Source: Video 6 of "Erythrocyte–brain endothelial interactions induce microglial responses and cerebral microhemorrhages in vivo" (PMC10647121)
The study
The authors take red blood cells (RBC) from FVB/NJ mice, treat them with the oxidative stressor tert-butylhydroperoxide (t-BHP) to age them artificially, or with PBS as control, label them and inject them into the blood of adult male mice. They then examine how the injected cells interact with brain vessels in the living animal.

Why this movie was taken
It belongs to repeated imaging of the same vessels at different times after injection. This one is from a mouse given t-BHP-treated RBC, 24 h after injection; Video 5 shows the same site at 4 h. It is in vivo two-photon imaging (920 nm) through a cranial window over somatosensory cortex, under isoflurane. Green: Tie2-GFP, brain endothelial cells (vessel walls). Red: PKH26, the injected RBC only; the mouse's own RBC are unlabelled. Single panel, 80 frames. High-resolution recordings were made at 32 frames/s, but it is unsure whether this file keeps that rate. No clock or scale bar is visible.

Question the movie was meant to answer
At 24 h, are labelled RBC visible in these vessels, and if so, where are they and do they move or stay in place?

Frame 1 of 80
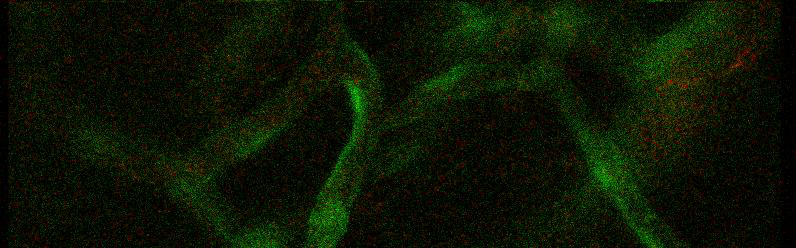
Endothelial cells, marked by Tie2-GFP, line a branching network of small vessels in the somatosensory cortex, probably mostly capillaries. Through these tubes the mouse's own unlabelled RBC normally squeeze in single file, bending to pass and delivering oxygen across the thin wall to the tissue between. A healthy RBC slides past the endothelium without sticking. Oxidation by t-BHP is known to stiffen RBC and expose phosphatidylserine, which can favour adhesion to endothelium and clearance by phagocytes, largely in spleen and liver. The experiment asks whether such cells, carrying PKH26 in their membranes, are still in these brain vessels a day after injection, and whether they flow or stay put.

At this moment the endothelial network looks continuous, with branches meeting at junctions around dark, vessel-free tissue. No distinct PKH26-labelled RBC stands out inside the sharply focused vessels, where the label signal is barely above noise. That includes the mouth of the right-hand branch off the central vessel, where the 4 h recording of this site shows one RBC lodged throughout, so that stall is no longer there. A weak, patchy PKH26 signal with a few short streaks lies over and beside the broad, blurred vessel at the right. It could be RBC, or membrane debris, held at or near the wall, cells caught in passage, or tissue autofluorescence. One frame cannot separate these; whether the signal stays in place will be the first test.

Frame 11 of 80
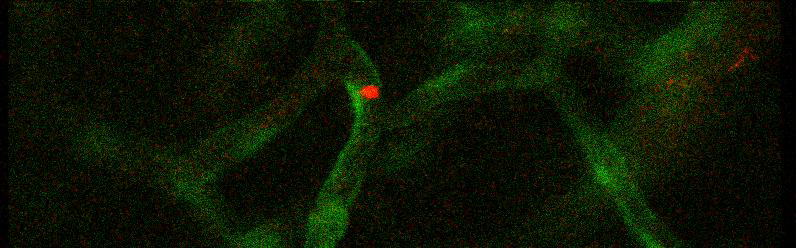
A labelled RBC is still circulating through these vessels 24 h after injection. A compact, strongly PKH26-positive body, about the size of a single cell, enters low in the central vessel, lies midway along it one frame later and reaches the bend just before the branch point in the next. The three evenly spaced positions and similar size make this one cell carried by plasma flow toward the junction. If the file keeps 32 frames/s and the body is a mouse RBC of about 6 µm, it travelled at roughly 0.7-0.8 mm/s, close to the capillary means of 0.9-1.0 mm/s reported in healthy mouse cortex (PMC12081204). That leaves little room for firm adhesion along this stretch, so at least some t-BHP-treated cells probably escaped clearance. Whether it pauses at the bend is not yet known.

The streaked PKH26 signal by the broad vessel has stayed in place throughout, which argues against cells in passage. Retained RBC or membrane debris, or autofluorescence, remain possible.

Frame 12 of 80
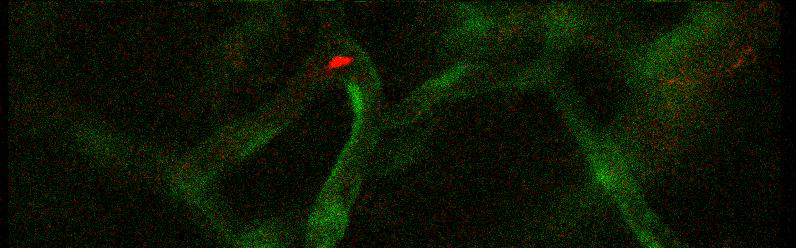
The labelled RBC rounds the bend without sticking: within one frame it has left the inner curve and reached the mouth of the left-hand branch, a little over two cell lengths further on. With the same assumptions (32 frames/s, a cell of about 6 µm), that is roughly 0.45 mm/s, well below its pace along the central vessel. The drop has an ordinary explanation, because flow leaving by the right-hand branch just before the bend would slow what remains; a tilt of the path out of focus or brief contact with the wall could add to it. No arrest is visible at this frame rate, so any contact with the endothelium was too brief or weak to hold the cell.

The cell's outline has changed from compact to flattened and slanted. It may be turning edge-on or bending as it enters the branch, but line-by-line scanning of a moving cell can shear it the same way, so this says little about t-BHP-induced stiffness. Its position suggests it is entering the left branch; in microvessels generally, RBC favour the daughter branch with faster flow.

The streaked signal by the broad vessel remains in place.

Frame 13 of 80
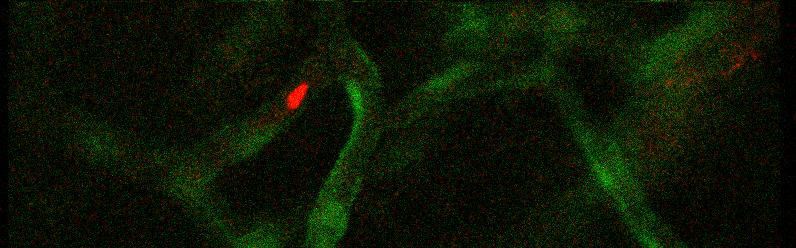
The labelled RBC has entered the left-hand branch and is being carried down it, which confirms the route suggested in the last note. It moved about two and a half cell lengths in one frame, or roughly 0.5 mm/s on the same assumptions. That is no slower than its passage around the bend, so neither the branch point nor the branch wall visibly held it. Whatever t-BHP did to this cell's membrane, it is not enough to cause firm adhesion here.

The cell now lies lengthwise along the vessel, with a broader leading end and a tapered rear. RBC in narrow vessels commonly align and deform like this under flow, so the cell may have kept some ability to bend. Its movement during the scan or a disc turning in flow could account for the elongation equally well, and one cell says little about the whole treated population.

The weak streaks by the broad vessel persist, still unlike flowing cells.

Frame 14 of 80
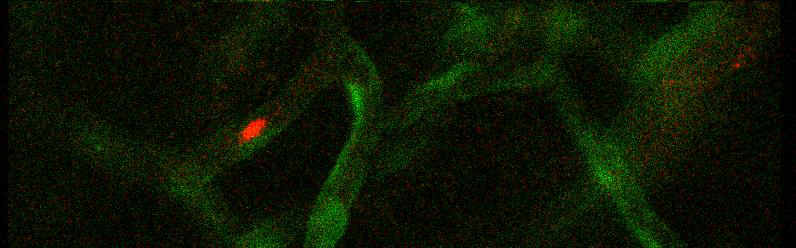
Plasma flow carries the same labelled RBC further down the left-hand branch at an unchanged pace. It again covers about two and a half cell lengths in one frame, roughly 0.5 mm/s on the same assumptions, and is approaching the next junction. A cell tethering and releasing along the wall would be expected to slow or lurch. None of that is visible at this frame rate, so the case against firm adhesion of this cell now extends to this stretch of endothelium.

The cell remains aligned with the vessel, but its leading end is less broad and its outline more even. It looks narrower than the lumen, with GFP-labelled endothelium along one side, so it may not need to squeeze here. A disc turning in flow and seen obliquely could look the same, so its shape does not report its stiffness.

The weak signal by the broad vessel persists in place.

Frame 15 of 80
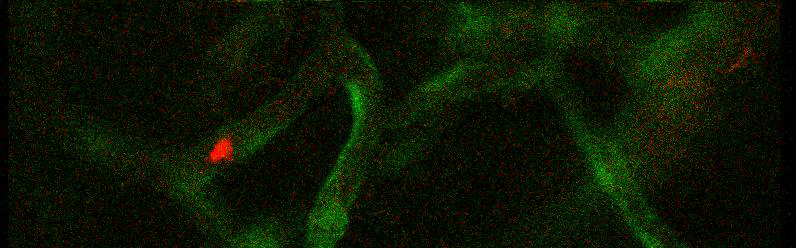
Plasma flow has brought the labelled RBC to the mouth of the next junction, still with no visible arrest. It moved just under two cell lengths along the left-hand branch in this frame, roughly 0.35 mm/s on the same assumptions, about a third slower than in the two steps before. Flow dividing at the junction, or the path tilting in depth, could cause this as readily as brief contact with the endothelium, so one slower step is not evidence of adhesion.

The cell has changed from an even, elongated outline to a shorter wedge with a broad rear. Because the vessel does not visibly narrow here, this fits a disc turning in flow better than squeezing, though scanning distortion also remains possible. Which daughter branch it will take is not yet clear.

The streaked signal by the broad vessel flickers in shape but keeps its place.

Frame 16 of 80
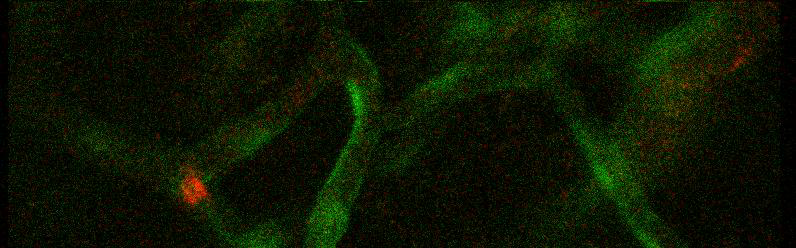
Plasma flow has carried the labelled RBC through the mouth of the junction without arrest, and the cell now sits on the side of the lower daughter vessel. It moved about two and a half cell lengths along its path in one frame, roughly 0.5 mm/s on the same assumptions, so it has regained its pace and the slower step in the last note was not the start of a stall. Its path has turned more steeply downward, so the lower branch is its likely exit, though the cell is still close enough to the fork that the next frame must confirm this.

The PKH26 signal has become dimmer, broader and mottled, with a weaker interior. The cell is probably sinking out of the focal plane as the vessel dips. A biconcave disc turning face-on could also look paler at its thin centre, because PKH26 sits in the membrane. Dye loss or lysis within one frame is unlikely.

The weak signal by the broad vessel stays in place.

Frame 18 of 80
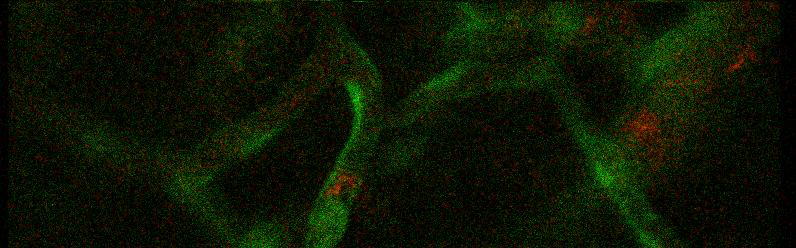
Flow has cleared the labelled RBC from the junction, so it did not lodge there. One frame later, a weaker, elongated PKH26 body lies in the deep, blurred vessel that the lower branch leads into, about five cell lengths on. If it is the same cell, it took the lower branch and sped up to roughly 0.9 mm/s on the same assumptions.

In the current frame that stretch is empty, and a mottled body overlies the lower central vessel. A second cell on the first one's route is possible, but the first was compact and strong there, whereas this body is broad and less than half as strong. It also lies about four cell lengths beyond the deep vessel's last position, in the direction that body was pointing, and has the same weak signal. Most simply, the same RBC is passing beneath the central vessel in a deeper plane.

Other labelled material is arriving. A diffuse PKH26 patch has strengthened over two frames at the lower edge of the broad vessel, probably an out-of-focus RBC, and two weak bodies have appeared in the blurred vessel at the top, near the broad vessel. The separate streak there remains in place.

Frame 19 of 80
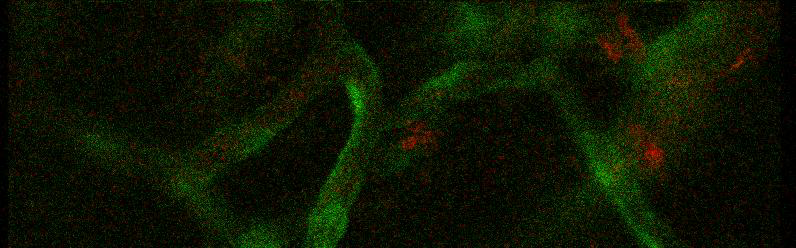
Blood flow now carries labelled bodies on three routes at once, so t-BHP-treated cells still circulate at 24 h in more than one vessel. The mottled body has left the central vessel and lies over a deeper, blurred vessel beside the near end of the right-hand branch. It moved about four and a half cell lengths, the same as in each of the last two steps, and its signal is unchanged. This supports one RBC travelling through a deep vessel that crosses beneath the central one, most simply the cell followed from the start, rather than a second cell in the central vessel itself.

At the lower edge of the broad vessel, the diffuse PKH26 patch has largely faded, and a compact, stronger body lies about one cell length below it. Probably the cell drifted into focus, which weakens the idea of retention there. The two bodies in the blurred vessel at the top have moved down to the near side of the broad vessel and strengthened, so they are probably being carried into it; whether they are two RBC or one distorted by defocus is unclear.

The separate streak has stayed put.

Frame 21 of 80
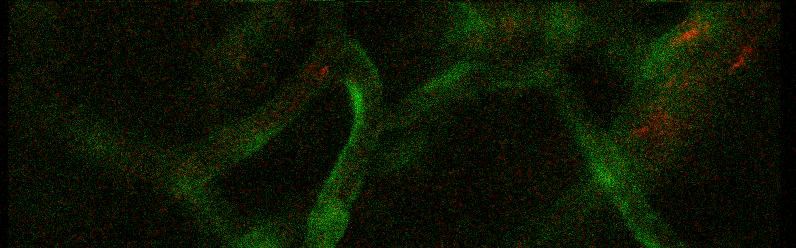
Flow is now sweeping a labelled RBC along the upper side of the broad vessel. The two bodies that approached from the blurred vessel at the top have become a single elongated body, which overlies the broad vessel and advances for two frames by roughly its own length each time. This fits transport better than retention, and one RBC seen out of focus as two lobes explains it as well as a pair.

The mottled body has not lodged by the right-hand branch. It moved up across that branch one frame ago and now lies, fainter, in the blurred vessel at the top, so the deep RBC is heading along the same route as the pair before it. Separately, a small, weak PKH26 body lies at the start of the left-hand branch, after faint specks in the upper central vessel one frame earlier. It is much smaller than the first RBC, so it may be a cell barely in focus or a fragment following the first cell's path.

At the broad vessel's lower edge, the compact body becomes mottled, then diffuse, while shifting only about one cell length. A slowed RBC leaving focus or one rising along the depth axis could explain this, so brief retention remains open. The separate streak stays fixed.

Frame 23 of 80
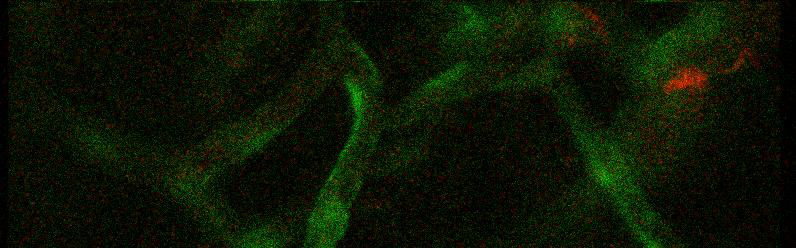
Blood flow is carrying labelled RBC along the broad vessel at two places, both in the same direction, toward the upper edge of the field. The cell on its upper side advances and is gone by the current frame. The diffuse patch at the lower edge has tightened into a strong body and moved up along the vessel by about one cell length or slightly more per frame. This argues against the brief retention I left open there: the patch was probably an RBC, or a small group given its width, travelling out of focus and rising into it. Its slower in-plane motion may reflect a path partly along the depth axis.

The weak body in the left branch moved about four and a half cell lengths in one frame, then faded near the next junction, so it did not lodge within the branch. The deep RBC last seen in the blurred vessel at the top has gone on through it toward the broad vessel, about two and a half cell lengths per frame. It now looks two-lobed, as the earlier pair did at the same place.

The separate streak stays anchored, with no sign of being carried along.

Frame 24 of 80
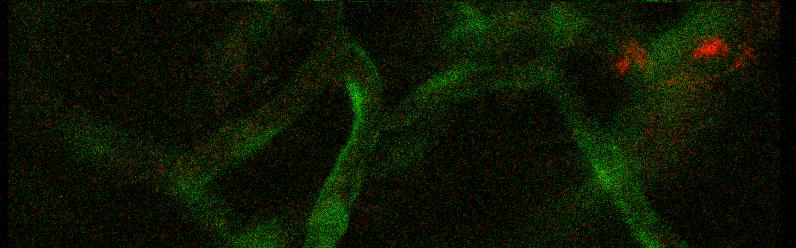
Blood flow is still moving labelled RBC through the broad vessel. The strong body, an RBC or small group, has gone about its own length further toward the upper edge of the field. It has become more compact and its PKH26 signal stronger, as expected if it is still rising into focus. This again fits transport, with no sign of arrest.

The deep RBC has been carried from the blurred vessel at the top to the near side of the broad vessel, another two and a half cell lengths or so. It still shows two lobes, one compact and one fainter and elongated, that move together, and it is stronger than before, so it is probably rising toward focus. Either a tight pair or one cell distorted by defocus would look like this; the single compact cell that probably fed this route makes the second more likely. It has reached the place where the earlier pair appeared before a body moved over the broad vessel. A tributary therefore probably joins here, which would suggest the broad vessel is a venule.

The separate streak keeps its place as the strong body comes alongside.

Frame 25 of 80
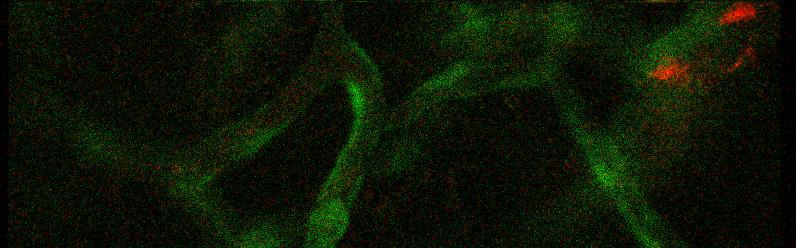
Blood flow is feeding labelled RBC into the broad vessel from the side while carrying others out along it. The two-lobed body beside the vessel has moved in by about two cell lengths, and a single broader PKH26 body now overlies the vessel's near side. Its lobes have merged as its signal strengthens, most simply one RBC coming into focus, though two overlapping cells are possible. This repeats the earlier sequence of a two-lobed body entering here by way of the same blurred vessel, so a tributary probably joins at this point. If this is the cell first seen in the central vessel, it has crossed the network from capillary to larger vessel in about half a second without a stall. Converging flow makes a venule more likely, but the joining vessel's wall is too blurred to confirm it.

The strong body ahead has moved a little more than its own length and is about to leave at the upper edge, so it did not arrest during its visible passage.

It passed the separate streak without visibly displacing it. The streak may be held at the wall or lie outside the flow path; its identity remains unresolved.

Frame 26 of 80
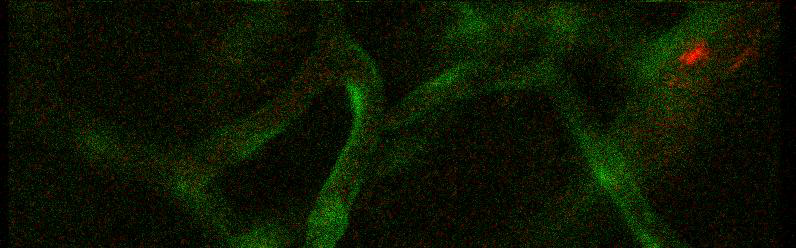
Blood flow is now carrying the body that entered from the side along the broad vessel, toward the same upper edge where the strong body has just left the field. It moved about its own length in this frame, so it did not stick where it entered. Its steps have shortened since it left the tributary, as expected where flow enters a wider vessel, though part of its motion could lie along the depth axis. This supports a shared outflow direction and a joining tributary, though the junction itself is still unseen.

Its PKH26 signal has tightened from a broad, ragged patch into a stronger core aligned with its path. A single RBC rising into focus or turning edge-on could explain that. If two cells had overlapped, one may have sunk out of focus or still lie against the other.

A few very faint, broken PKH26 lines near the vessel's lower edge could be another RBC moving quickly during the scan, but they are close to noise.

The separate streak has not moved with the flow, so it remains a candidate for retained material.

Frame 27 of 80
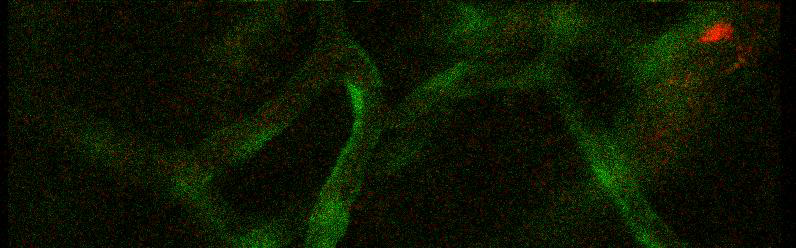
Blood flow carries the same labelled RBC further along the broad vessel at an unchanged pace. It moves about its own elongated length again, roughly 0.3 mm/s in the plane on the earlier assumptions, and is nearing the upper edge of the field. Two even steps give no sign of the slowing that tethering to the endothelium might cause, although part of its motion could be hidden along the depth axis.

Its PKH26 signal has filled out into a compact, more uniform body. No second body has separated from it, so a single RBC is now more likely than two overlapping ones, though a tight pair is still possible. The strong body before it also sharpened on approaching this exit, so the flow path probably rises toward the focal plane here.

The faint broken lines have given way to weak, diffuse specks near the vessel's lower edge, too close to noise to call an arriving RBC. The separate streak remains in place.

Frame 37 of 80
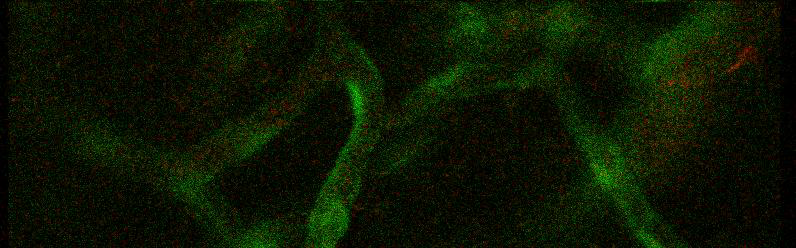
The labelled RBC has been carried out of the broad vessel: its strong PKH26 body is gone within two frames, and no distinct labelled cell follows. The network is in a lull of about 0.3 s if the file keeps 32 frames/s. Unlabelled host RBC are presumably still flowing, unseen. Injected cells are probably a small fraction of circulating blood, so they would arrive irregularly, and the earlier cluster may have been chance. A very fast passage could still have been missed.

The lull also serves as a check on retention. None of the cells seen passing has left a PKH26 body on the sharply focused endothelium, including at the bend and the junctions.

Two weak PKH26 sources hold their places with no labelled cells passing: the separate streak, and the haze within the broad vessel's outline. Passing RBC therefore do not produce either. Retained RBC or debris and autofluorescence remain possible, and their changing outlines are within the noise.

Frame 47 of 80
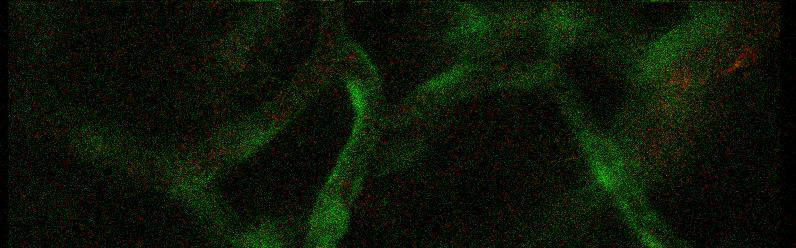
The lull in labelled RBC continues. No distinct PKH26 body crosses the focused vessels; at most, very dim specks near the end of the interval lie at successive points up the central vessel and at the bend, as a small particle might, but they are barely above noise. The gap now lasts about 0.6 s if the file keeps 32 frames/s, about as long as the whole earlier run of passages. Irregular arrival of a rare labelled population remains the simplest reading. Blocked flow cannot be excluded directly, because unlabelled host RBC are invisible, but no labelled cell was seen stopping first.

The weak PKH26 haze in the broad vessel keeps the same place and strength, apart from flicker, without travelling toward the exit. Like the separate streak, it could be a retained source, here probably deep or out of focus, although autofluorescence could explain either equally well. The streak itself holds its position, its outline changing only within the flicker.

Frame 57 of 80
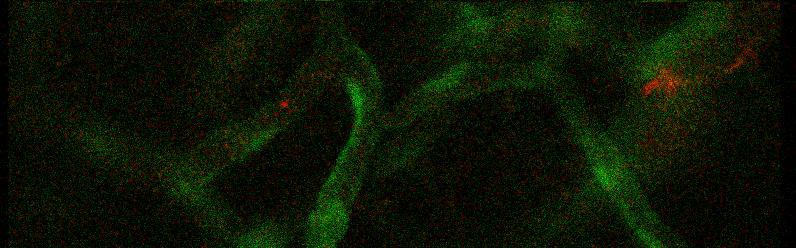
Labelled cells are arriving again after about 0.8 s, by two routes used earlier, so irregular arrival explains the lull better than blocked flow. A small PKH26 body appears low in the central vessel, moves midway along it, reaches the bend and two frames after that lies in the left-hand branch, at a pace like the first RBC's and with no sign of sticking. It looks much smaller than the earlier RBC. It may be an RBC edge-on or barely in focus, a shed membrane fragment (oxidised RBC are known to vesiculate) or a PKH26 dye aggregate, so it is not certainly a whole cell.

At the broad vessel's lower edge, a diffuse patch strengthens over three frames almost in place, then moves along the vessel at one cell length or slightly more per frame, now as a two-lobed mass beside the near wall. An earlier body brightened at this same spot before moving off, so RBC probably rise here from a deeper vessel, moving first along the depth axis rather than pausing on the wall. This inflow is separate from the side tributary above, so the broad vessel seems to collect from at least two. The lobes could be a small group, or one RBC distorted by defocus as in the earlier passages. The separate streak remains in place.

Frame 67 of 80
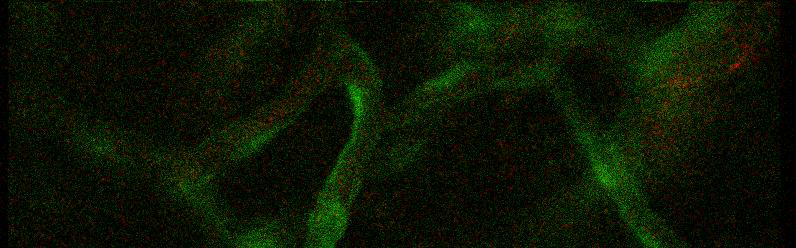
Blood flow has cleared both arrivals without leaving either on the endothelium. The two-lobed mass beside the broad vessel becomes one compact, strongly PKH26-positive body near the upper edge two frames later, then is gone in the next frame. It averaged about one cell length or slightly more per frame, matching earlier cells on this route, so its broadening at the lower edge was not lasting adhesion. The lobes merged as it sharpened, which favours one RBC distorted by defocus over a group. The small body ran on down the left branch, reached the next junction two frames later and was not seen again, so it did not lodge in the branch; its exit was not resolved.

A second lull follows, with no distinct labelled cell in the focused vessels, as expected for sparse cells arriving irregularly.

Meanwhile the separate streak and the weak haze in the broad vessel both persist, and at one point faint signal seems to bridge them. They could be parts of one stationary structure, perhaps retained membrane, a phagocyte holding PKH26, or autofluorescent tissue, but the bridge is close to noise.

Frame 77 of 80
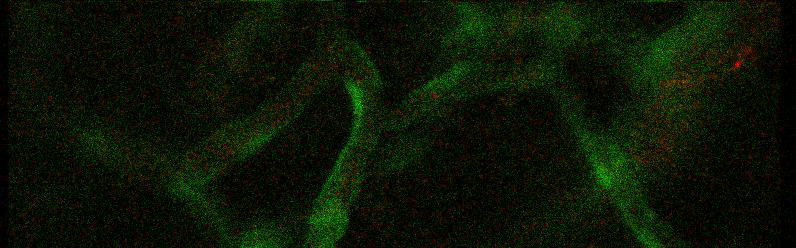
Plasma flow is carrying small PKH26-positive bodies through the central vessel, with no sign that they stick. One appears low in it, lies midway along a frame later, then at the bend, and then most likely as a fainter speck in the left branch. This is most simply the same particle, on the path of the earlier small body and at least as fast. Another lies beside the mouth of the right-hand branch, and in the frames after it dim specks lie progressively further along that branch. Each is barely above noise, but together they suggest that small particles are being carried into it, so the branch that held a lodged RBC at 4 h is probably open to flow.

Repeated small bodies make shed RBC membrane or PKH26 dye aggregates somewhat more plausible, because several whole cells would have to be edge-on or barely in focus. Neither is proven, and these bodies should not be counted as surviving RBC. No signal stays at the right branch's mouth, so nothing there points to retention.

No full-sized labelled RBC is visible in this interval. The separate streak and the nearby haze change only within their usual flicker. The streak has not moved; its identity remains open.

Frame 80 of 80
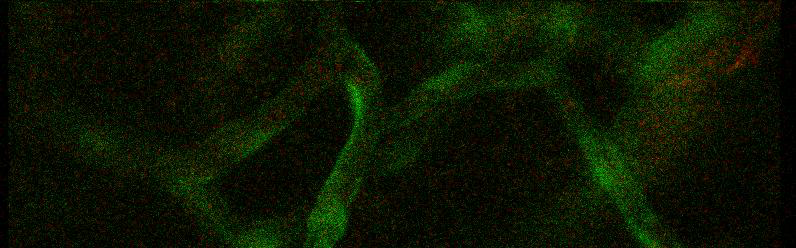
The network ends in another lull: no distinct PKH26-labelled RBC crosses the focused vessels. A last dim speck further along the right-hand branch is gone within a frame, which fits passage or noise and not retention. A spot between the broad vessel's haze and the streak in the final frame is within their flicker, so it is not an arrival.

Over the whole movie, about 2.5 s at 32 frames/s, some t-BHP-treated RBC are probably still circulating at 24 h, arriving sparsely and irregularly. None visibly sticks to the endothelium in the focused capillaries, at the bend or at the junctions, and the mouth of the right-hand branch, where an RBC was lodged at 4 h, stays empty. This does not exclude adhesion elsewhere, and cells that never arrived, having been cleared or trapped upstream, would be missed.

The exception is the separate streak by the broad vessel, unchanged in place and strength, with the haze beside it. No clear counterpart of either shows at the matching places at 4 h, but the focus differs, so they may be new or simply out of plane then. Immobility over seconds cannot distinguish retained RBC, membrane held by a phagocyte or autofluorescence.

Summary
Endothelial cells form branching microvessels through which blood carries the mouse's own RBC, unseen, and a sparse population of PKH26-labelled cells. Assuming 32 frames/s, the movie lasts about 2.5 s. At about 0.3-0.5 s (frames 9-16), one labelled RBC travelled up the central vessel at roughly 0.7-0.8 mm/s if it was about 6 µm long, slowed at the bend, and passed down the left branch to the next junction at roughly 0.35-0.5 mm/s, without arrest. Evenly spaced, out-of-focus positions then continue through a deeper vessel beneath the central one, across the blurred vessel at the top and into the broad vessel at the right, leaving the field by frame 29. Most simply this is the same RBC crossing the network in about 0.6 s. Between frames 17 and 25, two more labelled bodies entered the broad vessel, one by that same side route and one rising at its lower edge. All left in the same direction, and converging flow makes this vessel probably a venule. A lull of about 0.8 s followed, then one more large body and a small one near 1.7 s (frames 53-59), another lull, and small bodies around frames 68-78. The endothelial network did not visibly change. One weak PKH26 streak beside the broad vessel, and a fixed haze near it, stayed in place throughout.

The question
Labelled bodies are visible at 24 h, and those that could be followed move with the flow. The clearest sequence is frames 9-16 in the central and left vessels; frames 23-28 show transport along the broad vessel. In frames 37, 47 and 80, no labelled cell remains on the sharply focused endothelium. Comparison with the 4 h recording of this site gives the main result: one RBC then filled the mouth of the right-hand branch in every frame, and now that place is empty, with dim specks near frames 71-78 suggesting that flow enters the branch. Labelled cells in the left branch also moved roughly six to ten times faster than at 4 h, if both files share a frame rate. This movie shows that the stall is gone, not how it went. The exception is the streak by the broad vessel, which does not move, but whether it is a retained RBC, debris or autofluorescence cannot be decided. A few seconds and one site cannot show how much adhesion occurs overall.

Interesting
1. The stationary streak and nearby haze could be RBC or membrane held at the wall, or PKH26 inside a perivascular macrophage or microglial cell. I am confident that both are stationary, but not of their identity. Neither has a clear counterpart at the matching place at 4 h, though the focus differs. Pre-injection images, spectral separation, z-stacks and phagocyte labelling would test this.

2. Small PKH26 bodies followed the central vessel's route (frames 53-59 and 68-71). They could be vesicles shed by oxidised RBC, dye aggregates, or whole cells edge-on or out of focus. Confidence is low. Flow cytometry of 24 h blood for PKH26, TER-119 and size, with a dye-only injection, could separate these.

3. The lodged RBC at the right-hand branch may have been pushed on by flow, broken up, or taken up by a phagocyte or the endothelium during the 20 h between recordings. The movies cannot choose between these. Imaging the same mouth every hour or two, with phagocytes labelled and plasma dye to follow flow, would show which happens and whether faster flow comes before or after the clearance.

